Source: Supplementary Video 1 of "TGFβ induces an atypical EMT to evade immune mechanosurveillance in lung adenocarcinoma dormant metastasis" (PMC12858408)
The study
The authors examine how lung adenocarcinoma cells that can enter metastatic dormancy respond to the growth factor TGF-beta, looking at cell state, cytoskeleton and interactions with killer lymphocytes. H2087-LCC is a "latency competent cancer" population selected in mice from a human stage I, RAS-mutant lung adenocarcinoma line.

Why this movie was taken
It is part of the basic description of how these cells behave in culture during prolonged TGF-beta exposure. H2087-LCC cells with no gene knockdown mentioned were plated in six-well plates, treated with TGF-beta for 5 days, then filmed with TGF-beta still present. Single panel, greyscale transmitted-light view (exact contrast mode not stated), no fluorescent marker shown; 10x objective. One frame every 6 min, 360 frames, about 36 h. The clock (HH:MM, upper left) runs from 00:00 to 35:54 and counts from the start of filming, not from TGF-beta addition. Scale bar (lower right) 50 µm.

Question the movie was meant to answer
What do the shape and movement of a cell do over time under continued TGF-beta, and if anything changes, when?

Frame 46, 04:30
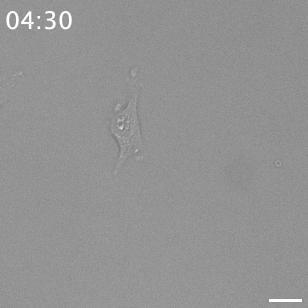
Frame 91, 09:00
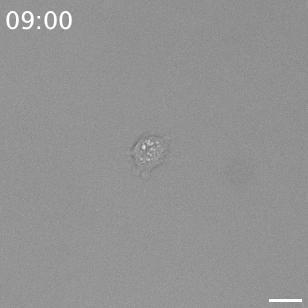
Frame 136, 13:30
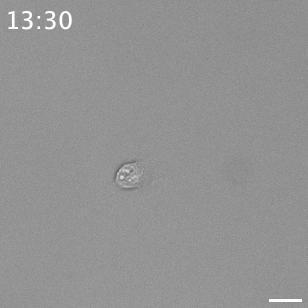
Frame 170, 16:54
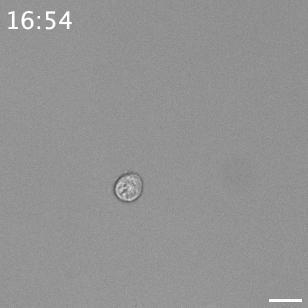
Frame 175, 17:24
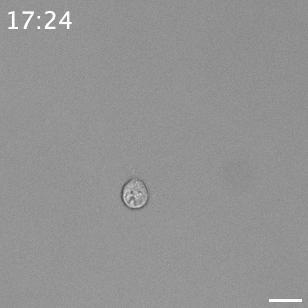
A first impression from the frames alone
The elongated-to-round change is reversible several times before it stays, with successive respreading attempts reaching less far. Seen: the cell shortens sharply at about 03:24, rounds at 05:12, respreads to about 150 µm, compacts from 07:30, and re-extends to about 85 µm at 09:48. It works further processes until 11:30 and makes one last broad fan at 13:42-13:54. After that no respreading occurs for about 22 h. Inference: the cell flickers between two shape states before committing, and the shrinking attempts look more like a gradual loss of grip or protrusive persistence than one abrupt contraction. Rounding under prolonged TGF-beta may be the paper's own result. The flickering, and therefore a measurable commitment time, is the part worth following.

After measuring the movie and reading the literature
One cancer cell rounds in steps, still probing
One filmed lung cancer cell kept in TGF-beta lost its stretched shape in steps over about 11 hours, poking out arms again several times without regaining its stretched body, and it still showed short faint probes late in the film.

This report concerns one cell in one movie. No untreated, washout or knockdown movie exists, and the only other movie has no cell that changes shape by itself. Whether other cells do this, and why, is therefore untested.

The source paper already says that these lung cancer cells become round under long TGF-beta treatment. The question was whether this cell flickers between elongated and round before committing.

Most of the listed events are real. The cell shortens at about 03:24, is compact near 05:00, has long thin arms again at 05:54 (126-152 um tip to tip), forms a 94 um teardrop at about 09:42 and makes small fans at 13:12-13:54. Length peaks fall from 181 to 94 um, and material far from the cell centre nearly vanishes after 7 h.

A return to the earlier state is not seen. At 05:54 thin arms extend from a body whose footprint keeps shrinking, from about 4,500 um2 at 3 h to 3,100 at 6 h and 2,400 at 14.5 h. Body aspect ratio does not exceed 1.8 after 04:54. Swings in length are present from the start and do not clearly grow before the change.

Several results limit this reading. Area falls in two steps, near 5 h and 11 h, rather than smoothly. Reach beyond the body partly recovers at 05:30-07:00 before shrinking again. Rebounds of length and aspect ratio are partly significant, though the whole-area rebound is not. So some reversibility is real, but it is in the arms, not in the spread body. A two-state flicker cannot be excluded from one cell.

Nor is there a clean commitment time. Pointed shapes return at 17:24-19:24 and faint processes at 33-36 h. A stricter control weakens this: only 34-36 h remains reasonably solid by measurement, and the earlier episode rests on the eye. The cell never respreads fully.

The paper's stills at 0, 4, 8, 12 and 24 h miss the re-extensions. Its still cultures show the two end shapes, loss of stress fibres and a need for gelsolin. A weakening actin frame fits, but nothing in the movie measures it. Related behaviour is known: HeLa cells losing adhesion shrink and round, and can respread; poorly adhering keratocytes are small and round with variable protrusion; TGF-beta rounds melanoma cells by contractility.

What is left as new is a finer description of a reported change in one cell, of modest interest.

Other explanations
1) Two-state flicker then commitment (the reader's view), about 15%. For: partly significant rebounds of length and aspect ratio; stepped rather than smooth decline. Against: area and aspect ratio never return to elongated values; intermediate plateaus rather than two states; no rise in fluctuation; later probes leave no sharp commitment time. One cell cannot exclude it.
2) Ordinary protrusion cycling on a shrinking body, with no separate trend in protrusion, about 15%. For: swings from the start. Against: reach relative to body radius also falls, from 2.72 to about 1.14.
3) Light damage, culture stress or early death, about 8%. For: shrinkage, higher contrast, no unfilmed control. Against: the cell stays intact, drifts about 5-8 um/h net after 10 h and has fine processes at 34-36 h; most H2087-LCC cells are round at day 7 in the paper's still cultures.
4) Mitotic rounding, <1%: no division in over 20 h of roundness.
5) Focus or segmentation artefact, about 2% for the main change: shapes are plain by eye. It does affect thin edges at 05:30-07:00, single-frame lengths and late faint tips, some of which could be debris.

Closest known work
Nearest: PMC12858408 (source; opened): same cell, same end shape. Left as new: only the within-cell course in one cell, i.e. area steps near 05:00 and 11:00, re-extensions that do not restore the elongated body, and faint late probes.
PMC10165398 (opened): interphase HeLa cells losing adhesion round with falling area and aspect ratio over 15 min, leave retraction fibres and can respread on a substrate. Differs: enzyme trigger, minutes not hours, actomyosin dependence.
PMC3086868 (opened): keratocytes at low adhesion are small and round with variable protrusion. Differs: cell type, no TGF-beta, shapes persistent.
PMC4651903 (opened): TGF-beta rounds melanoma cells by higher contractility. Differs: mechanism proposed, no stepwise respreading in the passages read.
PMC8920502 (opened): fluctuating single-cell shape trajectories in TGF-beta EMT of A549. Differs: epithelial-to-mesenchymal step.
PMC2949394 (opened): rounded and elongated melanoma modes inter-convert.
PMC4802415 (not opened, abstract only): bistable Rac1/RhoA motility switch.

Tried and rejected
First segmentation lost thin processes; replaced, overlaid and checked with a ring measurement. My earlier word 'gradual' was tested against steps and rejected for area and aspect ratio. A strictly monotone decline of reach was tested and rejected. The earlier one-sham claim of probing at 17-24 h did not hold against four shams and is now by eye only for 17-20 h. Mixture bimodality rejected: one trajectory with different start and end shapes must give two classes. Warning-fluctuation test negative, low power with one cell. Lengths above 200 um at 0-3 h not used (may join beaded tips). Video 2 rejected as a replicate.

